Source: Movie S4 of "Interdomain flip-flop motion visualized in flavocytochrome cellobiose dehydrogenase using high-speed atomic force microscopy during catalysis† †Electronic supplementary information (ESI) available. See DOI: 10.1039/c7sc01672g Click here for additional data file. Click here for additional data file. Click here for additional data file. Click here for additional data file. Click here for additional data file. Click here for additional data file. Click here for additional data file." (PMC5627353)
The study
The authors use high-speed atomic force microscopy (HS-AFM) to image single molecules of deglycosylated cellobiose dehydrogenase from the fungus Phanerochaete chrysosporium (PcCDH). The enzyme has a dehydrogenase (DH) domain containing FAD and a cytochrome (CYT) domain that holds heme, joined by a long flexible linker. Enzyme lacking its heme is anchored through the empty heme pocket of the CYT domain to heme attached to a flat gold surface.

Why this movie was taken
It is one of a series at different concentrations of the substrate cellobiose (0, 50, 100, 150 and 200 µM, plus one after cellobiose removal). This one is at 150 µM, as labelled in the frame. There is one panel and no fluorescent marker; the image is surface topography in false colour, with brighter meaning higher. Field 300 × 180 nm (axes in nm), 300 ms per frame; the printed clock runs from 0 to 73.5 s; playback 4.52x.

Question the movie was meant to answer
How do the shape and position of individual anchored enzyme molecules behave over time with 150 µM cellobiose present?

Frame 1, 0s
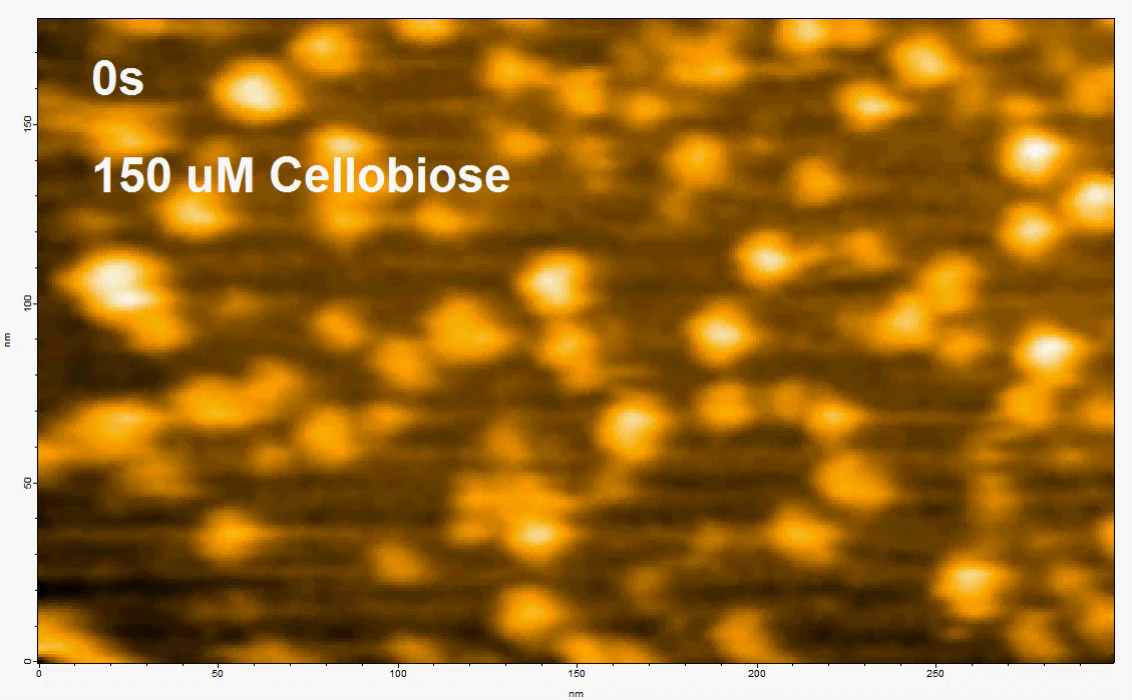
Single cellobiose dehydrogenase molecules sit on gold, each presumably plugged by its emptied CYT heme pocket onto a surface-bound heme, leaving the DH domain held by the flexible linker. In solution, the DH domain oxidises cellobiose to its lactone, reducing FAD; electrons then pass one at a time to the CYT heme, which delivers them to partners such as lytic polysaccharide monooxygenase. That transfer needs the domains to come close, while delivery probably needs them apart, so other work describes closed and open conformers in exchange. With one domain anchored, the movie can ask whether 150 µM substrate changes how the DH domain swings, or whether whole molecules shift or leave.

At this moment the surface carries dozens of separate enzyme-sized particles, mostly 12–20 nm across, broadened by the tip. Their heights vary: a few stand tall, many lie low. This could reflect DH domains held upright versus lying down, different attachment, or stacking. Some particles are compact and round, while others are elongated or paired, which fits either an extended two-domain molecule or two touching neighbours; the largest patches are probably aggregates. One frame cannot reveal mobility or turnover, so this is the positional baseline, with cellobiose already present.

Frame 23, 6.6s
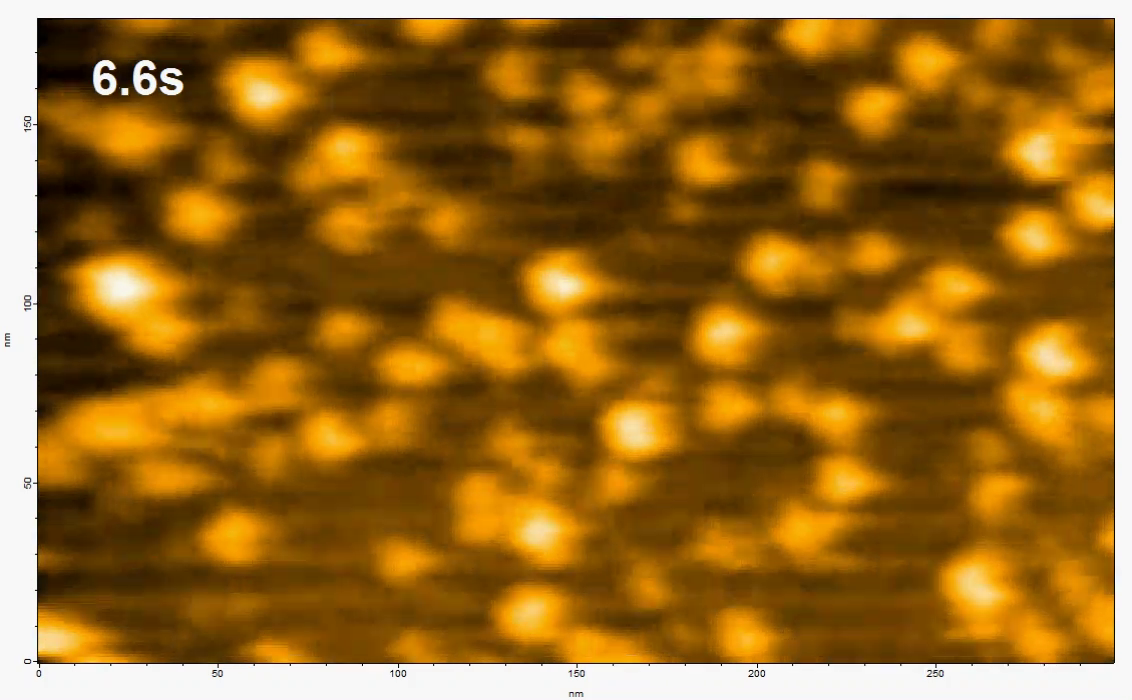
The anchored enzymes mostly keep their places while parts of some of them move, as expected if the CYT domain is fixed and the DH domain swings on its linker. The tall, compact molecules barely change over 6.6 s, so widespread detachment is unlikely. The lower molecules are livelier. One extends a low, ragged arm toward its neighbours by about 2–3 s, then the arm shifts and partly retracts. Right of the lower centre, two low neighbours that start apart touch at 1.2–1.5 s, part by 1.8 s and join again into one slanting body at 6.3 s. Ragged outlines lasting a frame or so suggest segments moving faster than the tip can scan them.

The arms are probably DH domains reaching out on the linker, though a loosely bound neighbour or tip dragging could look similar. Their back-and-forth character argues against lasting migration. With cellobiose present from the start, this interval cannot show whether substrate drives the motion; that needs the 0 µM movie. Nor can single catalytic cycles be assigned, since electron transfer itself is invisible here.

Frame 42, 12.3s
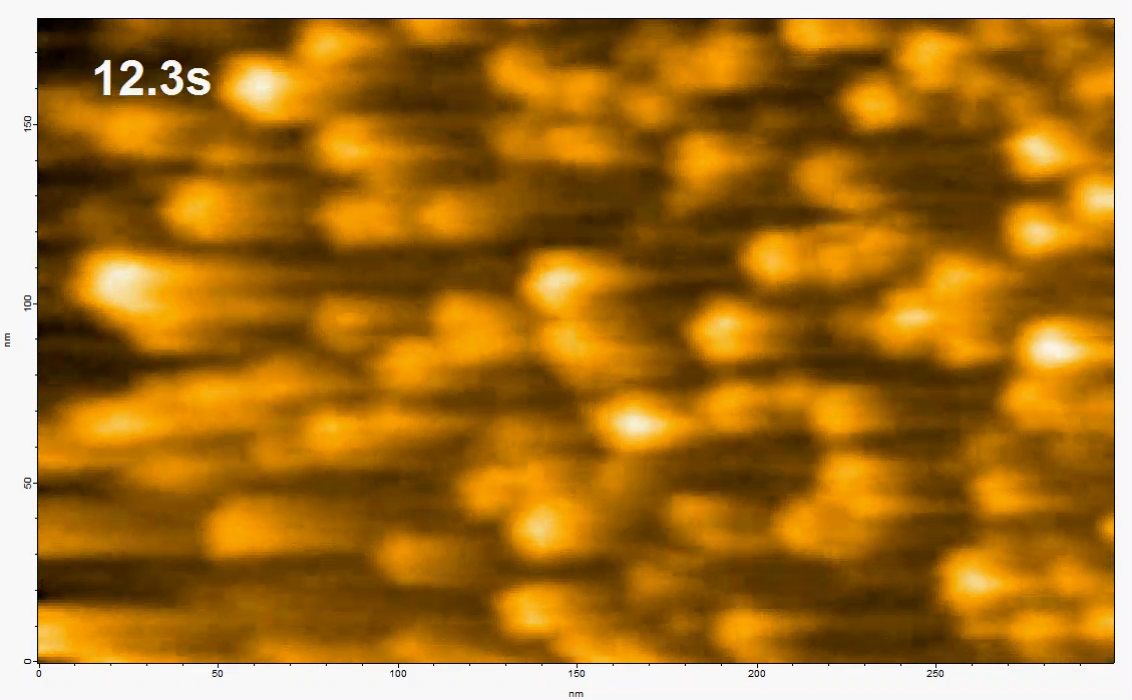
The anchored enzymes still hold their sites while their loosely held parts keep rearranging, so the heme plug has now outlasted about 12 s of scanning in 150 µM cellobiose. The tall molecules stay within a few nanometres of where they were. Mobility is again concentrated in low material. In the crowded cluster below the tallest particle, low strands fill the gap toward that particle at about 7.5 s, clear by 9.6 s, and become ragged again near 11.4 s. This repeated reaching and withdrawing fits DH domains sampling positions on their linkers, though weakly held neighbours could do the same. Beside one tall molecule, a low partner also changes outline repeatedly without leaving.

By 12.3 s many molecules share a one-sided tail along the scan lines, most likely because the tip tracks their trailing edges poorly. The apparent elongation and new bridges between neighbours therefore cannot be read as domain opening or association, and nothing here shows a concerted response to substrate.

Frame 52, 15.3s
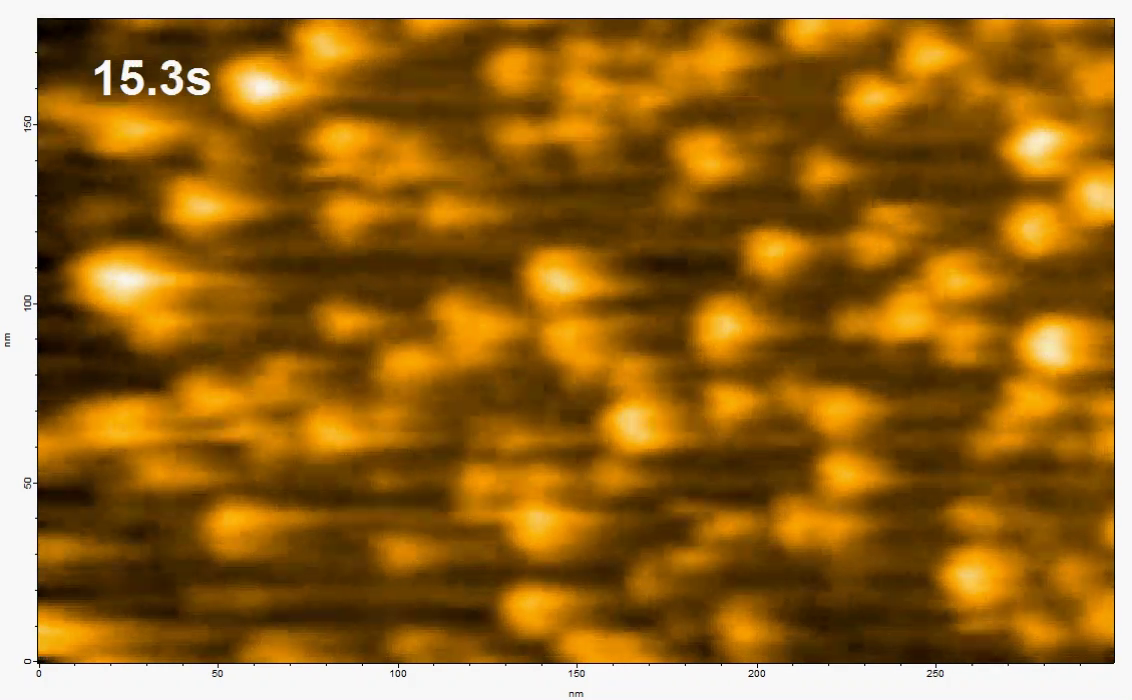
The anchored enzymes stay on their sites through a third few-second interval, and the main change is that the one-sided tails shorten between 14.4 and 15.3 s. They shorten across the field at once, which points to better tip tracking rather than enzymes closing together in response to cellobiose. This supports the earlier caution: the long ridge below the tallest molecule now resolves into several separate low particles, so most of its length was neighbours blurred together, not one extended enzyme.

Some changes are local and more likely molecular. Near one edge of the field, low material above a tall molecule shows only as streaks from 13.8 to 14.7 s, gathers into a lobe at 15.0 s and is a fainter patch by 15.3 s, while the tall molecule just below it holds firm. A DH domain swinging on its linker, pausing and moving off again, could do this, as could a poorly anchored enzyme pushed by the tip. A low patch beside another compact molecule likewise keeps changing outline while its neighbour stays put.

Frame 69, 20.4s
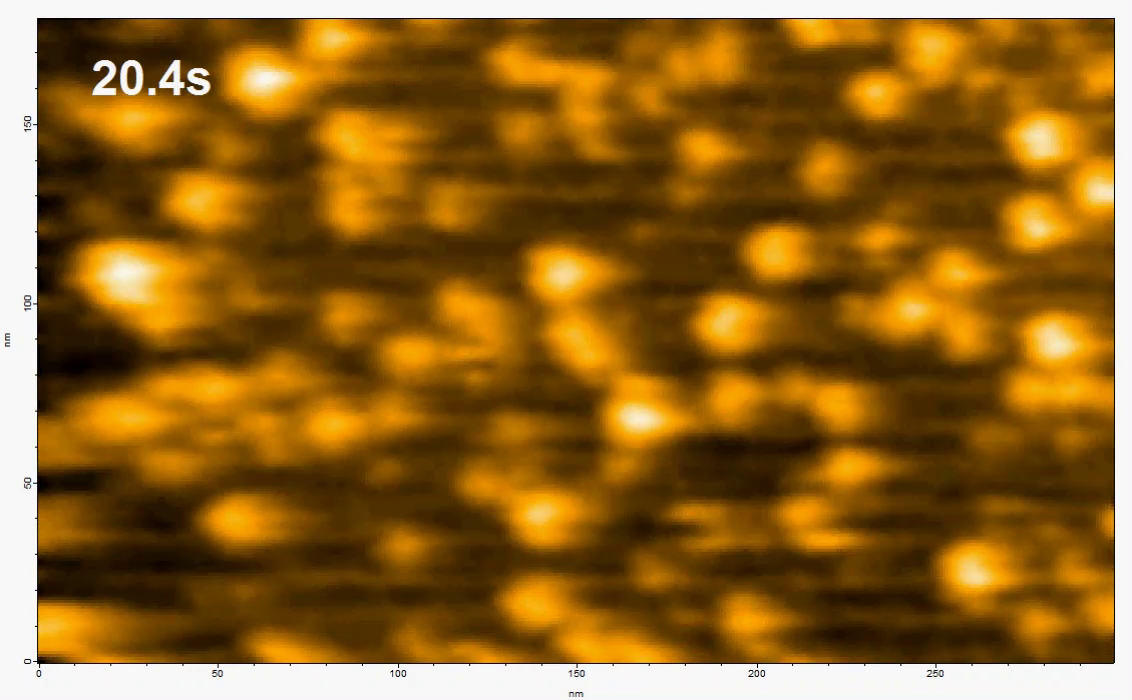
The anchored enzymes keep their array past 20 s, while low parts beside them change position or disappear. The tall molecules share an upward shift of only about 2 nm, which is stage drift rather than migration.

The clearest case is a low lobe beside a tall molecule near the right edge. It goes from a slanting tail to a compact lobe by 16.2 s, stays there until about 18 s, then turns ragged, splits, and lies as a broad band beneath its partner at 20.4 s. A pause of a second or two between fast shifts fits a DH domain switching between resting positions on its linker, although the split suggests a second loose molecule may be involved.

Above another tall molecule lower down, a low patch bulges at 16.2 s, frays at 17.1 s and is nearly gone by 20.4 s. That could be a domain swinging away or a weakly held enzyme leaving. These changes are not synchronised, so they look like independent molecular fluctuations; their dependence on cellobiose remains untested here.

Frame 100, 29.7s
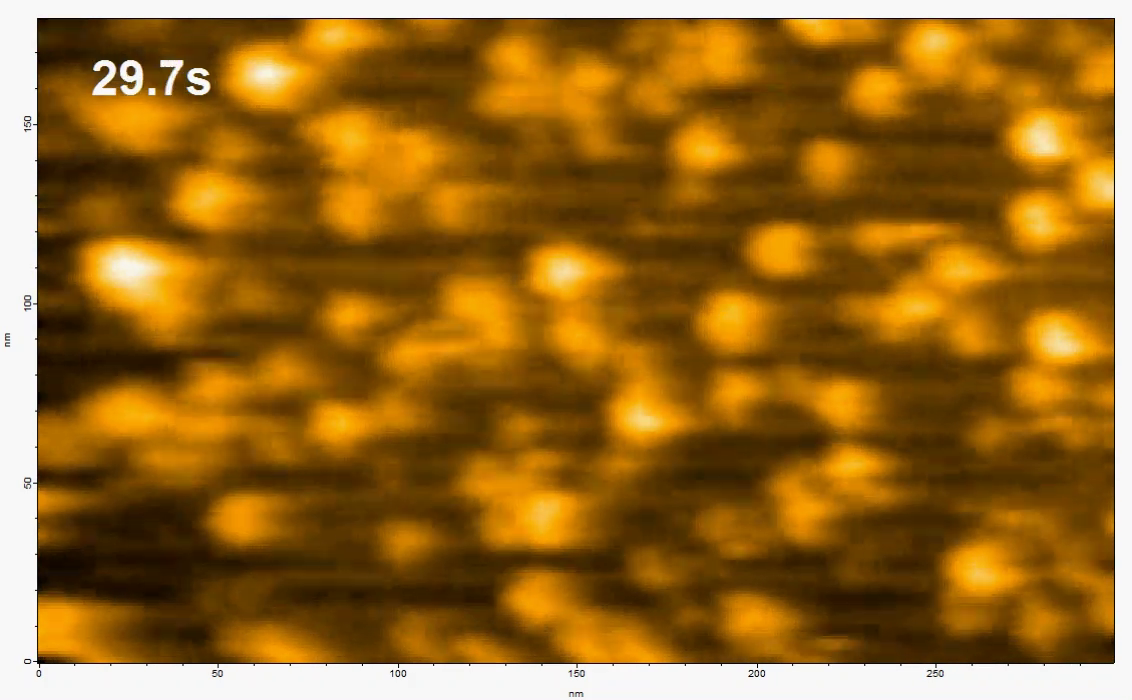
The anchored enzymes hold their sites to nearly 30 s, and low material around them now comes back to places it had left, so this looks like reversible sampling rather than steady loss or migration. In the gap right of the tall molecule in the lower centre, a low patch is streaky at 20.4 s, a slanting strand at 21.9 s and very faint at 23.4 s. It appears as a lobe at 25.5–27.0 s, breaks up at 27.3–27.6 s, holds as a compact lobe from 27.9 to 29.1 s, then fades. It probably streaks when it moves faster than the tip scans and looks compact when it pauses.

The lower of the two tall central molecules similarly gains a low bridge to the low partner above it at 21.3–22.5 s, which breaks by 23.4 s, returns at 27.9 s, breaks by 28.8 s and is back at 29.7 s. Either could be a DH domain swinging on its linker, but a weakly held enzyme rebinding would look alike. Near the right edge, the broad band has become a compact lobe again, supporting repeated switching between resting positions. The timings differ between molecules, so there is still no concerted response to cellobiose.

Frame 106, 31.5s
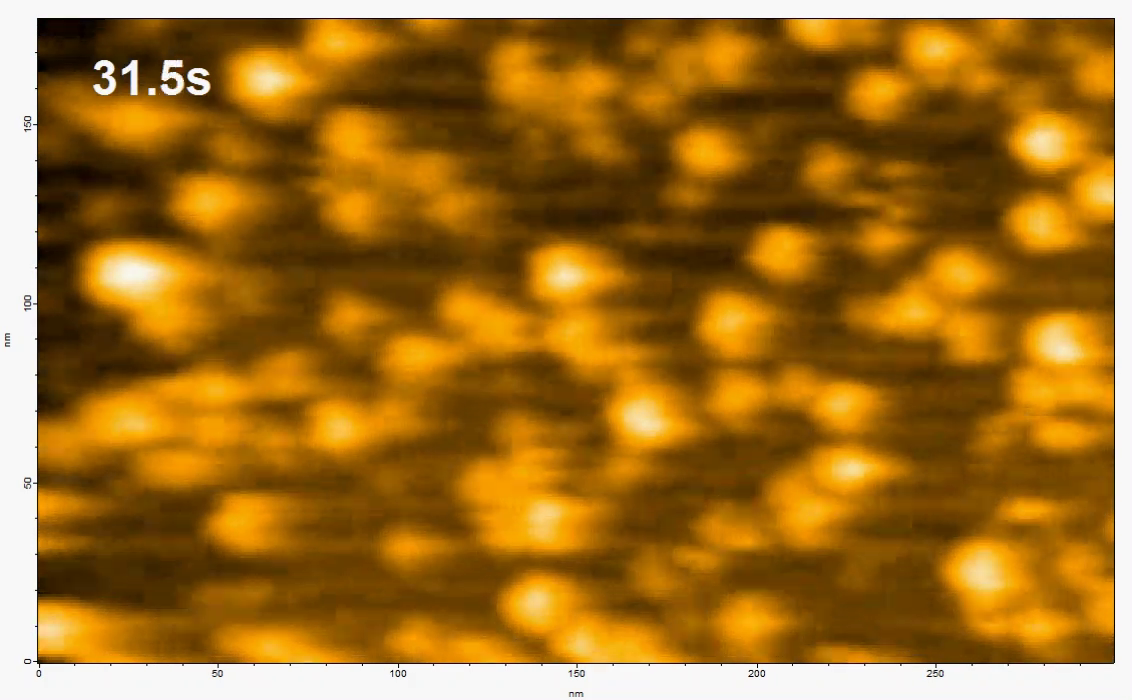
Loosely held parts of the enzymes rearrange within single frames in this interval, while the tall molecules stay put. The low patch in the gap right of the tall lower-centre molecule changes almost every 300 ms: faint at 29.7 s, streaked at 30.0 s, a ragged lobe at 30.3 s, streaked again, faint at 30.9 s, a lobe at 31.2 s, then split at 31.5 s. Its pauses of about a second in the previous interval therefore alternate with bursts too fast to follow. A tethered DH domain swinging on its linker would behave this way, and repeated return to one spot suggests it is held there, though tip pushing or a weakly bound enzyme remains possible.

Near the right edge, the compact lobe frays by 30.9 s and spreads back into a broad band beneath its tall partner, repeating the change seen at 20.4 s and supporting reversible switching. The upper-left cluster, by contrast, loosens into separate lobes, so it probably contains several weakly packed molecules. These changes remain local, with no shared response to cellobiose.

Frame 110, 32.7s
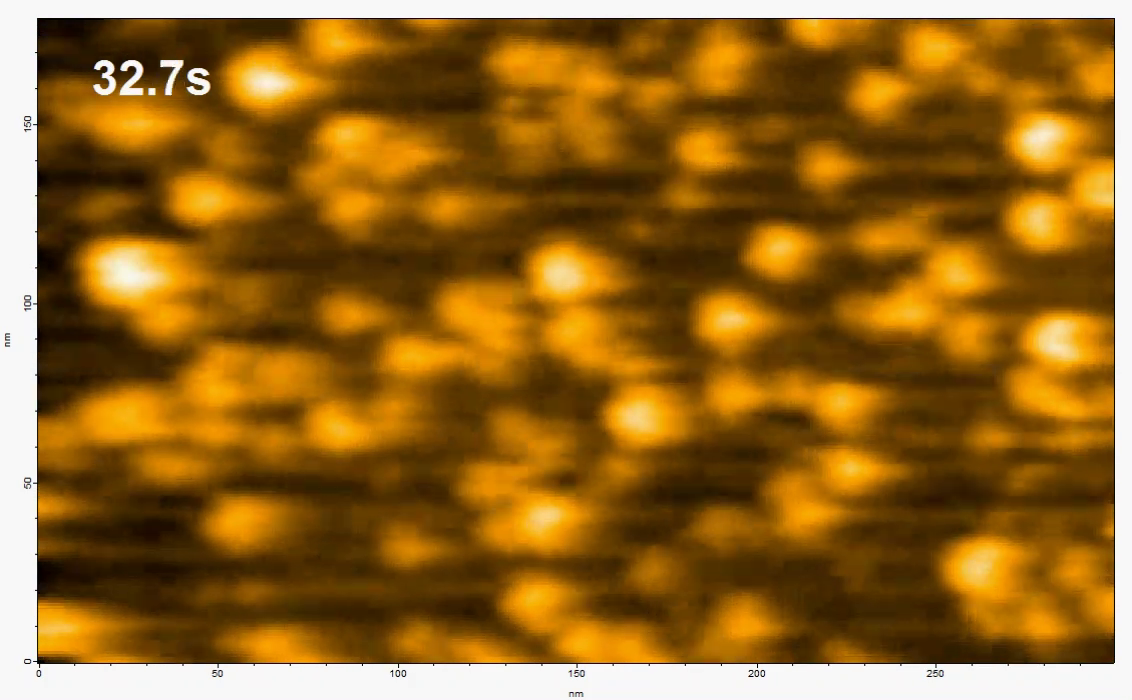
The anchored enzymes keep their places while the low material around them rearranges within one or two 300 ms frames, again one molecule at a time. The clearest case is the tall lower-centre molecule: the low shoulder on its left, broad at 31.5 s, shrinks to thin streaks at 32.1 s and is partly back by 32.7 s, while its peak hardly moves. A second low patch above that shoulder persists but splits, and a fainter one farther up weakens and spreads again. A DH domain swinging beside its fixed CYT domain could produce the returning shoulder, but several separate patches are too many for one linker, so loosely held neighbours probably contribute.

In the gap to the right, the low patch gathers into a lobe at 31.8 s, frays, streaks at 32.4 s and ends as a faint lobe, extending its earlier flicker. Beneath the tall right-edge molecule, the broad band becomes a compact, slanting lobe, again showing reversibility. Topography still cannot link these moves to catalysis.

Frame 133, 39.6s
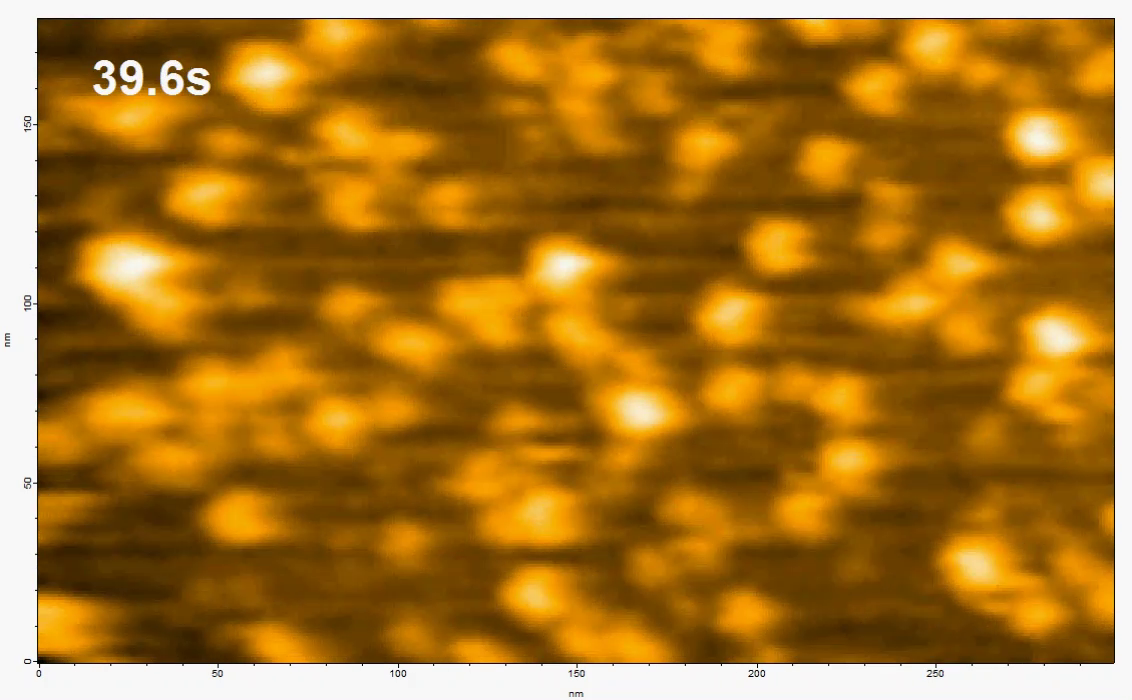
The anchored enzymes hold their sites to almost 40 s, while a loosely held segment visits the lower of the two tall central molecules again and again without settling. A streak appears above that molecule at 35.1 s. It becomes a low nub by 35.4–36.0 s, reaches up to the low partner at 36.3 and 37.8 s, is gone at 38.1 s, returns ragged at 38.4 s, is gone again at 39.0 s, and at 39.6 s links the two as a slanting bridge, much as at 21.9 s. The peak itself stays put, so a DH domain swinging beside its fixed CYT domain is plausible, although the segment could equally belong to the partner. The brighter peak should not be read as the domain standing up, because other tall molecules brighten too.

In the gap right of the lower-centre molecule, the low patch keeps moving: scattered streaks at 35.1–36 s, a slanting strand at 37.2 s, a compact lobe at 38.4 s, then several joined lobes. That spread may exceed one tethered domain, so a weakly held enzyme now looks more likely there. Timing still differs between molecules.

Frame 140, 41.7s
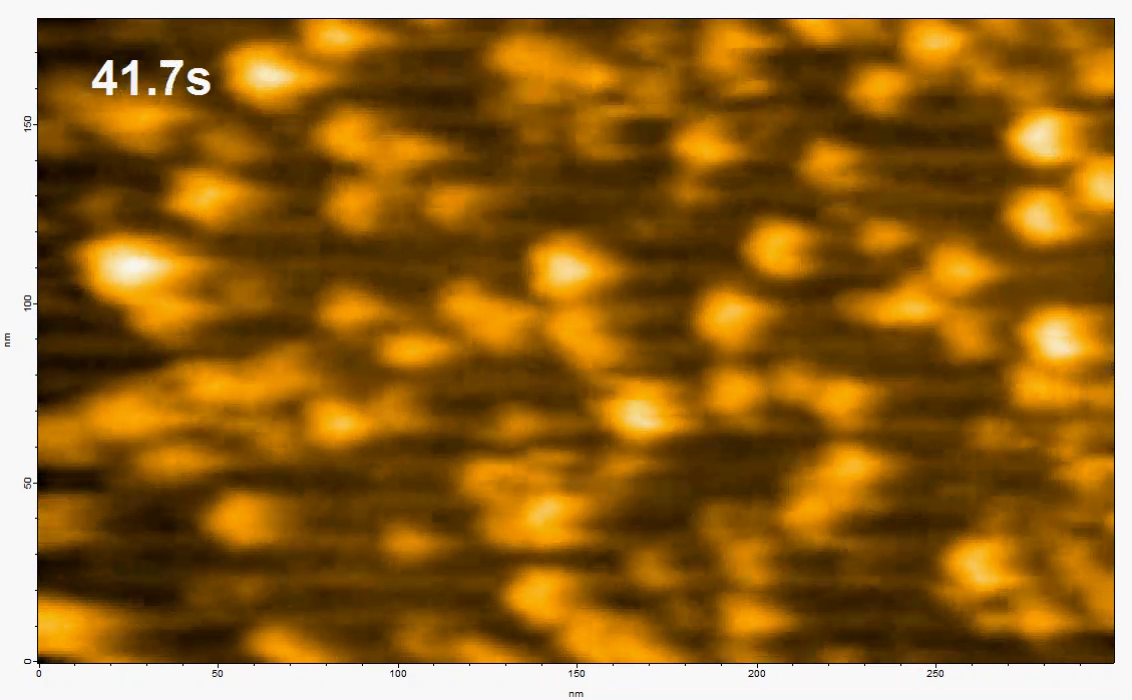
The enzymes stay anchored, and the loose segment on the lower tall central molecule keeps hopping. Its bridge to the low partner above breaks within 300 ms at 39.9 s, leaving a nub on the molecule itself. The nub frays, leans toward the partner at 40.8 s, stands above the peak again at 41.4 s and is a thin slant by 41.7 s. The peak hardly moves, so a DH domain hopping between nearby positions beside its fixed CYT domain is plausible.

In the upper-left cluster, low material fills the gap among three particles at 39.9 s, clears by 40.8 s, refills at 41.1 s and is mostly gone by 41.7 s, a reversible exchange that linker swinging or a weakly held enzyme could produce. Right of the lower centre, the two lobes of the slanting body, which have met and parted since the first seconds, stay in contact from 39.9 s through this interval; this could be neighbours touching or one molecule's two domains. In the gap beside them, a low lobe shows from 41.4 s at a new place, against the molecule below. Cellobiose dependence remains untested.

